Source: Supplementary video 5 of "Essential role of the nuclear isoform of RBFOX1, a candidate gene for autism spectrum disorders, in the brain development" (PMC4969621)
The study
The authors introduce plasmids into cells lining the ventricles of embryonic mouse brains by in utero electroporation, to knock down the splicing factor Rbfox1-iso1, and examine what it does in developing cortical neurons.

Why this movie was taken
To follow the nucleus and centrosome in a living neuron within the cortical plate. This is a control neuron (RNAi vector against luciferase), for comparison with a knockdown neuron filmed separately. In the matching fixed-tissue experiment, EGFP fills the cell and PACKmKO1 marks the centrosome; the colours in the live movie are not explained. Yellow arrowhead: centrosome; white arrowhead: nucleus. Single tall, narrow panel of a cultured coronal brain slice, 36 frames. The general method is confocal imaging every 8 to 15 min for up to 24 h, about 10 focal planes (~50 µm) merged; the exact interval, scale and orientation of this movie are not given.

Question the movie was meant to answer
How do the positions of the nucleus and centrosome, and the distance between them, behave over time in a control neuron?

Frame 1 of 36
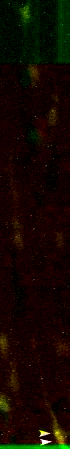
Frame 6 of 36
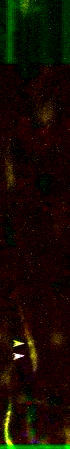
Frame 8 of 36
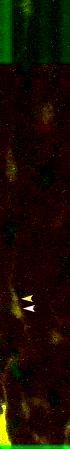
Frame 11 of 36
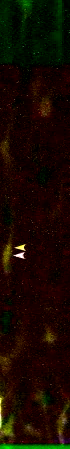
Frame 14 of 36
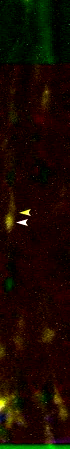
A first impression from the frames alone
The advance alternates large and small steps, locked to odd/even frame number through the whole movie. Seen: the centrosome arrowhead moves farther from odd to even frames than from even to odd in nearly every pair (clear exception 13-14, tie around 21-22). By rough reading of the contact sheets, the mean step is between two and three times larger; the nucleus shows a weaker version. The neuron ahead seems to share it in frames 1-7 (2-3 and 4-5 look like near-twins), and the bright neighbour's tip jumps at 33-34 and 35-36 but barely at 34-35. Inference: independent cells should not hold one phase with the camera for 36 frames, so unequal time intervals (dropped or merged time points) are the simplest cause. Yet the gap also tends to open in large-step intervals and close in small-step ones, which unequal timing alone does not obviously predict, so a real stroke near two frames long could be aliased in. This affects every statement in the notes about leaps, near-pauses and cycle rhythm.

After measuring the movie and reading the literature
Every third time point appears to be missing
The neuron seems to alternate big and small steps because the posted movie very probably leaves out every third image, so the time between frames alternates between about 30 and 15 minutes.

A young neuron climbing through the cortical plate seems to limp: a large advance, then a small one, locked to the frame number. The limp is in the pixels. The centrosome moves 16.8 px from odd to even frames and 6.6 px from even to odd, larger in 15 of 17 pairs (p=0.0001). The nucleus is weaker and not significant alone (11 of 17 pairs). One neuron ahead shares the phase in 3 of 3 early pairs. The claimed late jumps of a neighbour's tip could not be confirmed.

The limp is not particular to the neuron. With it masked out, the tissue changes more in 16 of 16 odd-to-even intervals against 0 of 17 others, and 11 of 12 image blocks agree. The knockdown companion, video 6, agrees in 12 of 12 blocks. Videos 1-4 have no block with strong parity (0 of 40) and amplitude ratios near 1, although video 2 shows a small rank excess (p=0.003-0.02). So the effect is counted in two movies, 5 and 6, and I claim no more.

Figure 6d supplies the likely time base. Its control curve has 54 vertices about 15 min apart, and the movie has two thirds as many frames, 36. Removing t=1, 4, 7... gives r=0.86 with the movie's nucleus-centrosome gaps, and r=0.89 for frame-to-frame changes; other phases reach at most 0.67 and 0.56, and under 0.4% of random one-per-triplet deletions match. The same phase makes odd-to-even intervals the long ones, as the tissue shows. Halving the long steps leaves no significant parity.

Several results are less tidy. There are no timestamps. I read the figure by eye, five vertices being inferred from spacing. The fit loosens after frame 12, and a free alignment chose another path. In video 6 the figure barely separates the phases, and its 37th frame is unexplained. Export-time thinning is inference; the data do not separate it from equivalent resampling.

The worry that a real stroke is aliased in rests on the gap opening in 12 of 18 long but 4 of 17 short intervals. Gap parity is not significant (p=0.13) and the full series has no dominant rhythm, though one cell gives little power. Published 2-min recordings of cultured cortical neurons call saltatory movement relatively arrhythmic.

The observation stands, the timing interpretation is supported, and it is an artefact. Per-frame speeds, pauses or cycle times from videos 5 and 6 need the spacing restored. This does not undermine Fig 6d.

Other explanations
(1) A camera-locked two-frame stroke of the neuron and no timing cause: ~1%. Against: parity in 11/12 tissue blocks and in a second movie.
(2) A detectable real stroke on top of unequal timing: ~3%. For: gap opens 12/18 vs 4/17; centrosome ratio 2.55 exceeds 2. Against: gap parity p=0.13, residual centrosome p=0.15, same contrast in Fig 6d p=0.30, no dominant rhythm in Fig 6d (largest peak 12% of power; period-3 5.7%, p=0.22). These are single-cell tests with little power.
(3) Microscope really alternated 15/30 min: ~2%. Against: Fig 6d has vertices at the missing times, including sharp ones (e.g. ~1.9 h and ~6.4-6.7 h region), though Fig 6d's even spacing is the authors' plot.
(4) Arrowhead placement alone: <1%; tissue carries the parity.
(5) Duplicated or blended frames: <1%; background high-frequency correlation 0.03-0.25, identical pixels 1-4%.
(6) Unequal timing of some other pattern: ~3%.

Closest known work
Nearest: PMC5451835 (opened): dropped frames and variable inter-frame intervals give false motion timing; same kind of artefact, but ultrasound and at acquisition. PMC2440755 (opened): saltatory cortical neuron movement at 2-min sampling is relatively arrhythmic (n=38, in vitro, no centrosome marker). PMC4617638 (opened): same group's iso2 study, longer N-C distance; timing not addressed in passages read. PMC4969621 (source, opened): Fig 6d. What is left as new is only a note about how videos 5 and 6 were made; no new biology.

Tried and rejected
Duplicated or blended frames. Unconstrained alignment of movie to figure, which did not recover the drop pattern. Parity in videos 1-4: no amplitude effect, weak rank effect in video 2. Period-3 test on Fig 6d, negative. Neighbour-tip tracking, threshold-dependent, script stopped. Searches for this exact video artefact found only analogues.

